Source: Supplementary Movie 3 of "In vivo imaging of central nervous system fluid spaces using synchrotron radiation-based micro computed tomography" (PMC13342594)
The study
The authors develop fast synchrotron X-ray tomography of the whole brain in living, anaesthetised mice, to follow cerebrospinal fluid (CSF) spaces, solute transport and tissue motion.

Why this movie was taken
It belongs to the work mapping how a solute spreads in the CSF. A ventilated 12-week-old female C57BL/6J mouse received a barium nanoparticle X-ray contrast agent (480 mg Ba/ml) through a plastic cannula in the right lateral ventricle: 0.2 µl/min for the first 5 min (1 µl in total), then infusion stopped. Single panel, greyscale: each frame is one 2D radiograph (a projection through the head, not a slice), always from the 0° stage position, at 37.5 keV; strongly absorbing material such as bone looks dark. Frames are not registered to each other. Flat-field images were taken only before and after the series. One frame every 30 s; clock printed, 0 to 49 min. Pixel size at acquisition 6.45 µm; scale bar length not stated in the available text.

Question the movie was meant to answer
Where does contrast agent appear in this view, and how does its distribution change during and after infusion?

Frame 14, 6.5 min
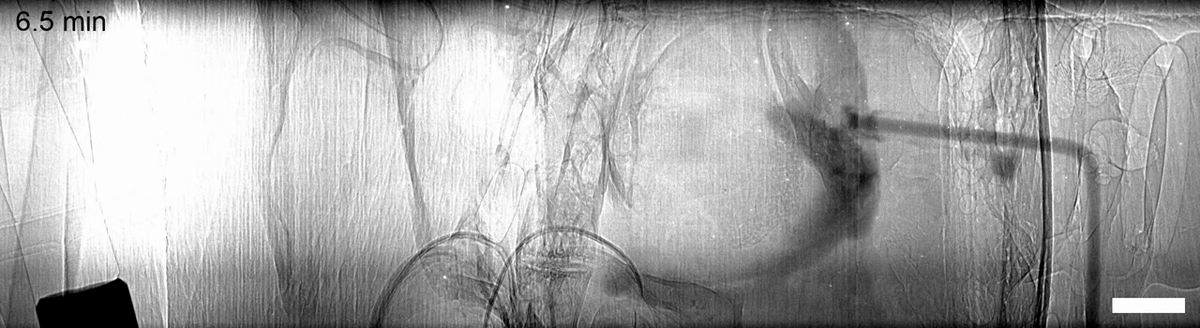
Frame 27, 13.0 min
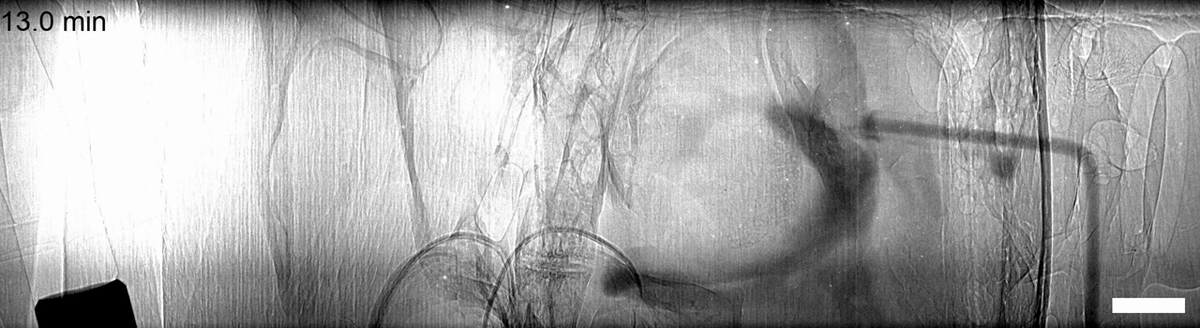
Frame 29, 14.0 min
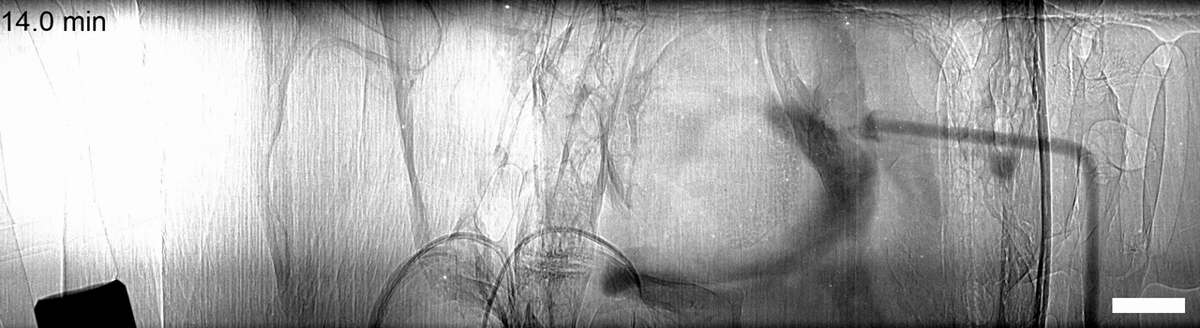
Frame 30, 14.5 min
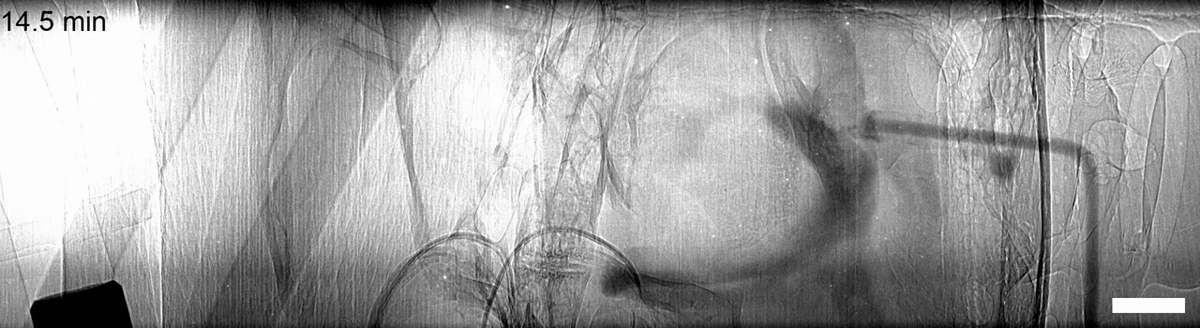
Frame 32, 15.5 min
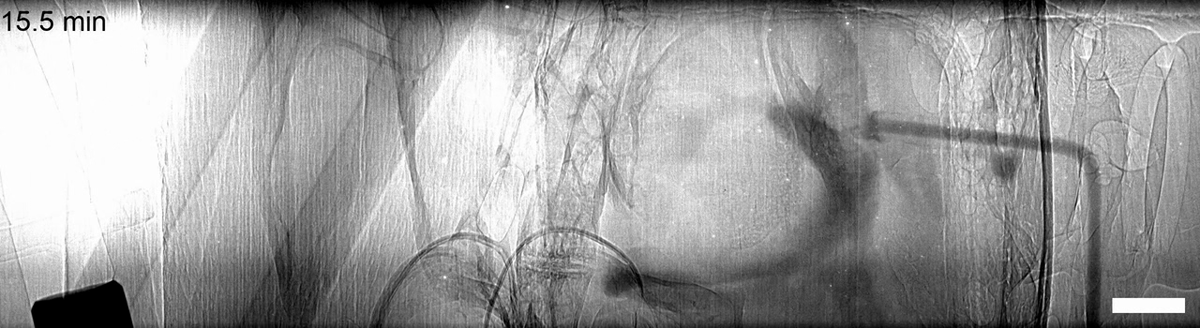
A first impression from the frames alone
Gravity may shape the spread: the dense agent may be sinking caudally, not only being pushed or carried by CSF. Frames: the infused side pales abruptly after 9.5 min, while the blunt end, one of the lowest-lying parts of the outlined ventricles in the image, darkens until about 12 min. A streak also points caudally, and the cannula column later withdraws down the caudally running tubing. Established: a suspension with 480 mg Ba/ml is denser than CSF, and tomography beams are usually wide horizontally, short vertically and used with a vertical rotation axis. Inference: the wide, short field with vertical falloff suggests that the mouse is upright and image-down is gravity. A dense current could then explain the rapid emptying, the preferential caudal filling and the siphoning, so the early map may not represent natural solute transport. The notes invoked density only for the tubing.

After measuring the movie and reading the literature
Heavy X-ray dye may sink through brain ventricles
In one mouse, after dye delivery into a brain ventricle stopped, the entry chamber paled while a low-lying blind pocket on the same side kept darkening for 3 to 5 minutes; the mouse is drawn head-up and the dye is very dense, so gravity may contribute, but no test of gravity was done.

Gravity was not tested: there is no isodense agent, no inverted animal, and no full volume here to examine for layering. The one layering test I could run, inside the blunt pocket, found none that lasted. What follows is one mouse.

The observation itself holds, in 1 of 1 ventricular-infusion radiograph movie. The infused core climbs to 9.0 min and keeps 55% of its 9.5 min value at 13 min. The blunt ventral-caudal pocket gains a further quarter, peaking at 13-14.5 min. The same mouse's tomogram curves agree: the caudoventral right ventricle peaks near 6.9 cm-1 when the infusion site has fallen to about 4.2. Clipped grey levels therefore do not explain it.

The abrupt paling does not need gravity. Total load rises steadily to 9-9.5 min and then drops, so delivery apparently ended there, whatever the nominal 5 min stop. Siphoning does not explain it either: the cannula column scarcely moves before about 17 min. The text and Supplementary Table 2 disagree on dose.

Some facts favour sinking. Fig. 1, a schematic, shows the mouse head-up, with rostral up in the radiograph. The agent was 480 mg Ba/ml; its density is unreported but must well exceed CSF (inference). Differences of 1% or less steer spinal drugs in a published model. The rostral horn nearly stops gaining while core and pocket still rise. Lower rows of the pocket fill first, though projection geometry could mimic this.

As much speaks against it. The horn is the first region to show agent, drains slowly, and late retains the same fraction of its maximum as the pocket. The caudal streak falls after 9.5 min. The left ventricle is nearly even, about 2.7 caudally and 2.5 rostrally. In a second mouse (Movie 6) the brightest end while agent enters appears to be the upper inlet, by my matching to Fig. 6. In a third (JP28, text values) the fourth ventricle is no richer than the lateral ventricle. Independent repeats: 0 of 3 movies opened.

The paper plots the curves but ascribes post-infusion spread to natural diffusion and convection; I found no discussion of gravity in what I read. Baricity effects in CSF are well known. I put a material gravity contribution at about even odds, with infusion displacement into a poorly flushed pocket as the main rival. The useful caution is narrow: in this mouse the map after infusion cannot be assumed free of agent weight.

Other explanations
(a) Infusion displacement of a concentrated plug down the arm, then ciliary/pulsatile mixing and poor flushing of a blind pocket, without material gravity (about 45%). For: upper arm brighter than pocket at 9 min in Fig. 4d; pocket fills last, peaks late; left side nearly even. Against: pocket gains about 25% after the total load peaked and ends above the infusion site.
(b) Back-withdrawal into the cannula causes the paling (about 2%). Against: front moves about 9 px (0.12 mm) by 17 min in a lumen about 11 px wide, of order 0.002 µl. Later withdrawal (authors: backpressure) may be partly siphon; not decidable.
(c) Clipping, flat-field drift or motion as the whole cause (about 3%). Against: tomogram curves give the same order. Drift does affect late values (low control region about 0.1).
(d) Floor-first filling is projection geometry (arm joining from below, or left and right arms overlapping): not excluded, so not used as proof.

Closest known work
PMC11108058 (opened in passages) is the nearest: theory and computation for spinal intrathecal drugs; density differences of 1e-4 to 1e-2 alter dispersion, and heavy solute stays caudal when seated. Same: buoyancy of a non-isodense solute in CSF, upright. Different: human spinal canal, no ventricles, no nanoparticle agent. Left as new: only the proposed application to mouse ventricles with this agent, untested.
Abstract openings only: PMC10338005, buoyancy in a wavy-walled channel; PMC12956671, spinal anaesthetic spread depends on baricity and posture; PMC8855808, MRI of low-rate lateral-ventricle infusion in mice, gravity not mentioned in the opening; PMC12176260, mouse intraventricular cannulation compared with cisterna magna; PMC3184160, ExiTron nano in mouse liver.
Five searches found no test of gravity with this agent in mouse ventricles; the search is limited.

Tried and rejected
Back-siphoning as the cause of paling: rejected by column position. Lasting layering in the pocket: not found; the downward centroid shift after 35 min is confounded by background drift. Mass budget: body loses about 4000 units by 13 min, pocket gains about 340, so most lost signal is not found in the pocket; clipping and agent leaving the field prevent a balance. Movie 2 layering: plane perpendicular to the inferred gravity axis. Movie 6 orientation: no axis labels; matched to Fig. 6 by eye, moderate confidence.

